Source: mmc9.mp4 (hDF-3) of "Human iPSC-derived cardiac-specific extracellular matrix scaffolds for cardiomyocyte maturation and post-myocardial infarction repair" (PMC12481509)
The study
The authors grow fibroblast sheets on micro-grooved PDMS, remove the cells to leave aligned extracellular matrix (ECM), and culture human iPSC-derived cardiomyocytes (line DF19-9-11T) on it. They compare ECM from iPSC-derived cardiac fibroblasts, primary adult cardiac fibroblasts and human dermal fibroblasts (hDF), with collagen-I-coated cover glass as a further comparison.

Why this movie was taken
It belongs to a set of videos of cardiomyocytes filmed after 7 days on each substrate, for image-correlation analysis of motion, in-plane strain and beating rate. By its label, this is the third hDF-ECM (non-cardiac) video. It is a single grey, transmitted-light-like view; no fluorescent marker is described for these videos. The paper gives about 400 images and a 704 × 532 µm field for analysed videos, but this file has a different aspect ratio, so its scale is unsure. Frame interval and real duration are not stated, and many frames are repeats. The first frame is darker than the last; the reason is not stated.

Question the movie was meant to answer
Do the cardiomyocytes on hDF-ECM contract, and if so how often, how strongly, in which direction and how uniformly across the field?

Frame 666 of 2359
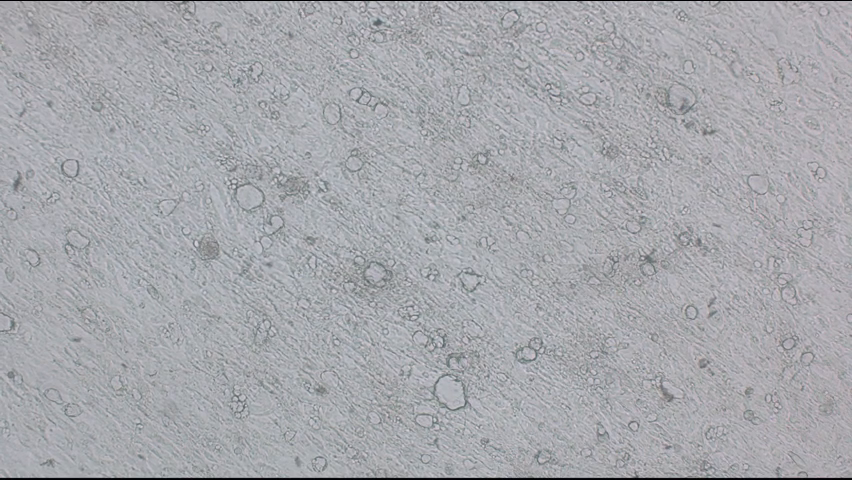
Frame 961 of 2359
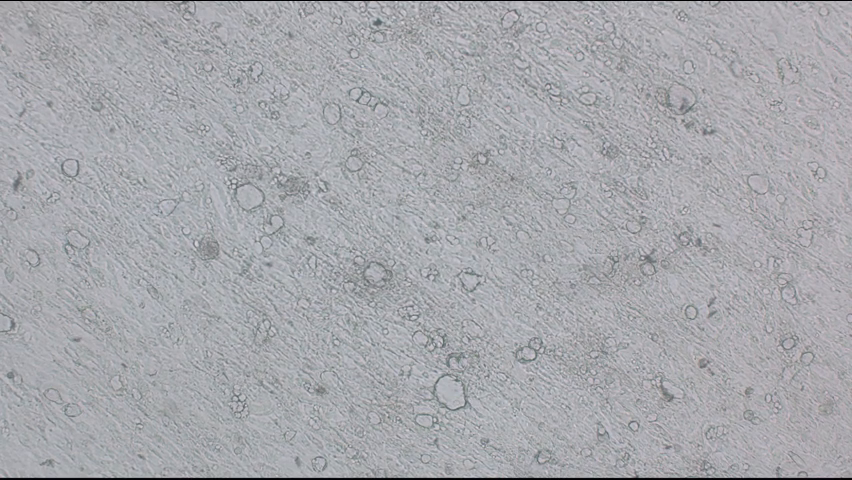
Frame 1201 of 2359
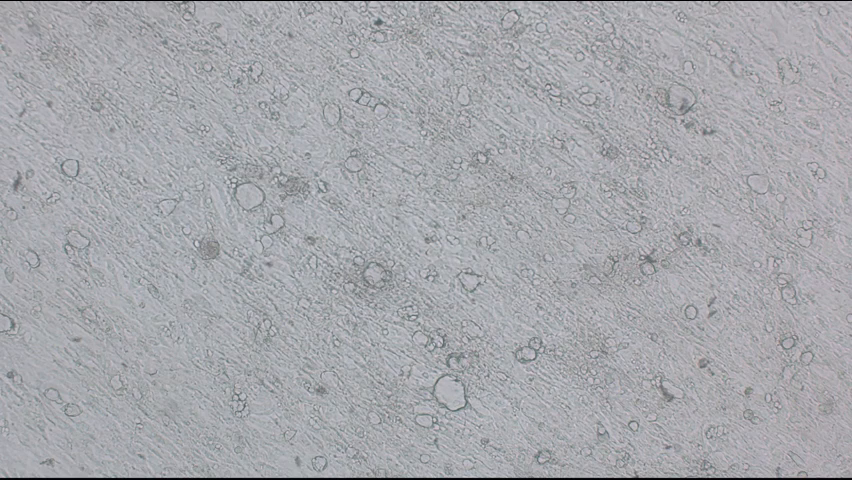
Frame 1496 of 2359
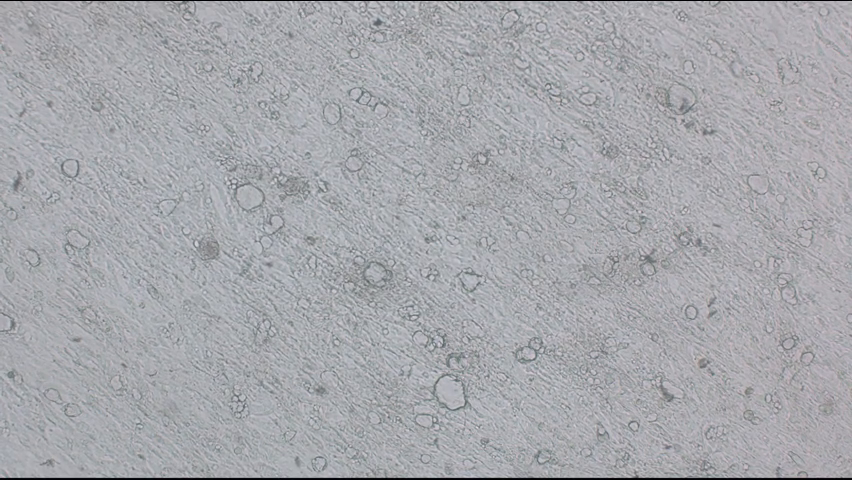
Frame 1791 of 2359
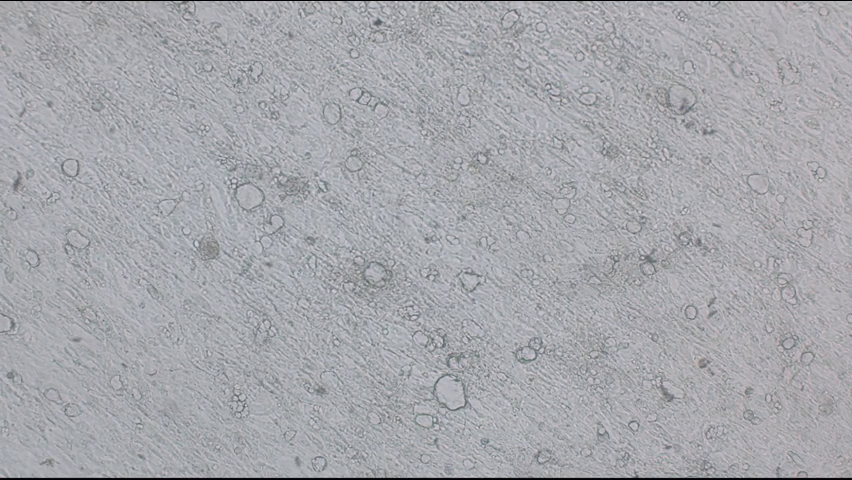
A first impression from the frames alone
Beat spacing is patterned: runs of standard intervals end in a longer one, and one 12-interval sequence occurs twice exactly. The notes' onsets from frame 649 to 1249 give intervals of 48, 48, 52, 48, 56, 48, 48, 52, 48, 48, 56, 48. The onsets from 1481 to 2081 give the same list, shifted by 832 frames. Of the 46 intervals after frame 77, 27 are 48 frames long, and in these two stretches every second or third interval is longer, alternating 52 and 56. Ordinary random jitter should rarely do this. Possible biology (guess): a pacemaker under a slow rhythmic influence, or two weakly coupled pacemakers. Possible non-biology: a periodic recording stall added to a nearly regular beat, or a reused stretch of recording. A simple loop of the whole movie is unlikely, because the onsets disagree outside the matching stretch (for example 593 + 832 = 1425, but the beat is at 1445). The pattern was read from approximate onsets in the notes, not from the contact sheets.

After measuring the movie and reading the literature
Patterned heartbeat spacing comes from coarse video timing
The repeating long-and-short spacing of heartbeats in this one movie is what an almost steady beat looks like when the picture changes on a cadence of about 6 file frames and only every 4th frame is read, so it is not evidence of a biological rhythm.

Two checks could not be made: the original timestamps and the undecoded frames were not available. The claim below concerns one movie, mmc9.

The cell sheet beats together: 12 of 12 tiles show the same 46 beats, with 539 of 552 tile onsets within one sample of the whole field. The first reader's list is correct. The 12 intervals from frame 649 equal the 12 from frame 1481, and shuffled order gives such a repeat in 0.0004 of trials.

The order does not require a biological rhythm. The movie is read every 4th frame, and its picture also changes on a cadence of about 6 frames. This second clock is seen without a beat model. In contraction, 22 of 22 held picture pairs fall in one of three sampling positions, more than in any of 5,000 permutations, and 0 of 46 beat onsets fall in that position. hDF-4 shows the same avoidance, 3 of 40 onsets.

A steady beat of 50.1 frames seen through both clocks takes 8 or 9 pictures. Nine pictures are 54 frames, which 4-frame reading turns into 52 and 56 alternately. This reproduces 24 of 24 intervals in the two windows; 4-frame reading alone misses 4 of 24. A repeat is then ordinary: 40% of simulated steady pairs, against 0.4% with 2-frame jitter.

Evidence against a tidy version: only 22 of 54 pairs that should be held are held. Grids of 4.5 and 7 frames also fit both windows; 6 wins by total misses (2 of 38 against 5) but ties with 7 in the joint fit. Two of 17 intervals after 1481 misfit. The start needs a period of 49.25-49.95 frames and later parts 50.05-50.35, so slow drift or lost frames remain. Of five other movies, two support the cadence, three do not decide, and none repeats a 12-run.

Three short intervals (40, 36, 36) follow contractions of 4-8 frames instead of 12-20. I infer lost frames; early beats are not excluded. The 44-frame interval is unexplained. The windows are not reused footage (residual correlation -0.03 against 0.89 for neighbours).

The paper gives mean strain and rate only (Figs. 4, 6, 7, 8; supplement). The nearest paper opened, PMC5789600, treats frame rate as a timing limit. What remains is a caution: do not take beat-to-beat intervals from this file.

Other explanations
Reused footage (below 1%): mean image difference at lag 832 is 2.908, and its minimum over 76 frames is 2.688, no match; residual correlation -0.03, maximum 0.13, against 0.89 for neighbouring frames.
Pacemaker under slow rhythmic influence (about 3%): not needed by 24 of 24 window intervals; it would not make onsets avoid the held class. A slow drift up to about 2% is not excluded.
Two weakly coupled pacemakers (about 1%): 12 of 12 tiles have the same 46 beats, 539 of 552 onsets within one sample; delays below 4 frames cannot be seen.
4-frame reading alone of a steady beat (about 2%): misses 2 of 12 in each window.
Stalls or dropped frames alone (about 1%): 1 double hold found, at 301; does not give the 52/56 alternation.
For the odd short intervals: dropped frames (about 85%) or early, cut-off beats (about 15%). 3 of 45 beats have contractions of 4 or 8 frames and are followed by 40, 36, 36; no timestamp test could be run. The 44-frame interval after 1249 follows a normal 12-frame contraction and is not explained this way.

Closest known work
PMC5789600 (opened, passages): nearest. Discusses video frame rate as a limit on beat-interval timing and interpolates 15 and 60 Hz signals to 1 kHz. Differs: human face pulse; it reports little effect of frame rate, and the passages show no aliased sequence.
PMC3984432 (opened, passages): image correlation of beating iPSC cardiomyocytes at 30 or 50 frames per second; no quantised interval pattern in the passages read.
PMC6773847 (opened, passages): beat rate variability of stem-cell cardiomyocytes, electrodes at 2 kHz.
PMC8920264 (opened, passages): pacemaker translocation in 2D cultures at 1 kHz; nearest to the biological guess.
PMC5968354 (not opened): sinoatrial beat variability by high-speed video.
Left as new: nothing biological; only a caution about the timing of this file.

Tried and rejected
Sub-frame onsets by interpolation keep the 48/52/56 steps, because the rise is one jump. Grid scan over 18 sizes: 4.5 and 7 frames also fit both windows, but miss 5 of 38 and 5 of 38 over three segments against 2 for 6 frames. Joint 10-interval fit: 6 and 7 tie (6 of 40). mmc10 block fit does not favour 6 (7 of 30; none 8, 9-frame 7), so a regular beat alone does not explain mmc10. mmc11, mmc4 and mmc7 fits give no clear preference. Image reuse at lag 832 rejected. Relaxed-phase differences show no clean hold class. 2129-2333 has no exact 6-frame fit at any period tried.

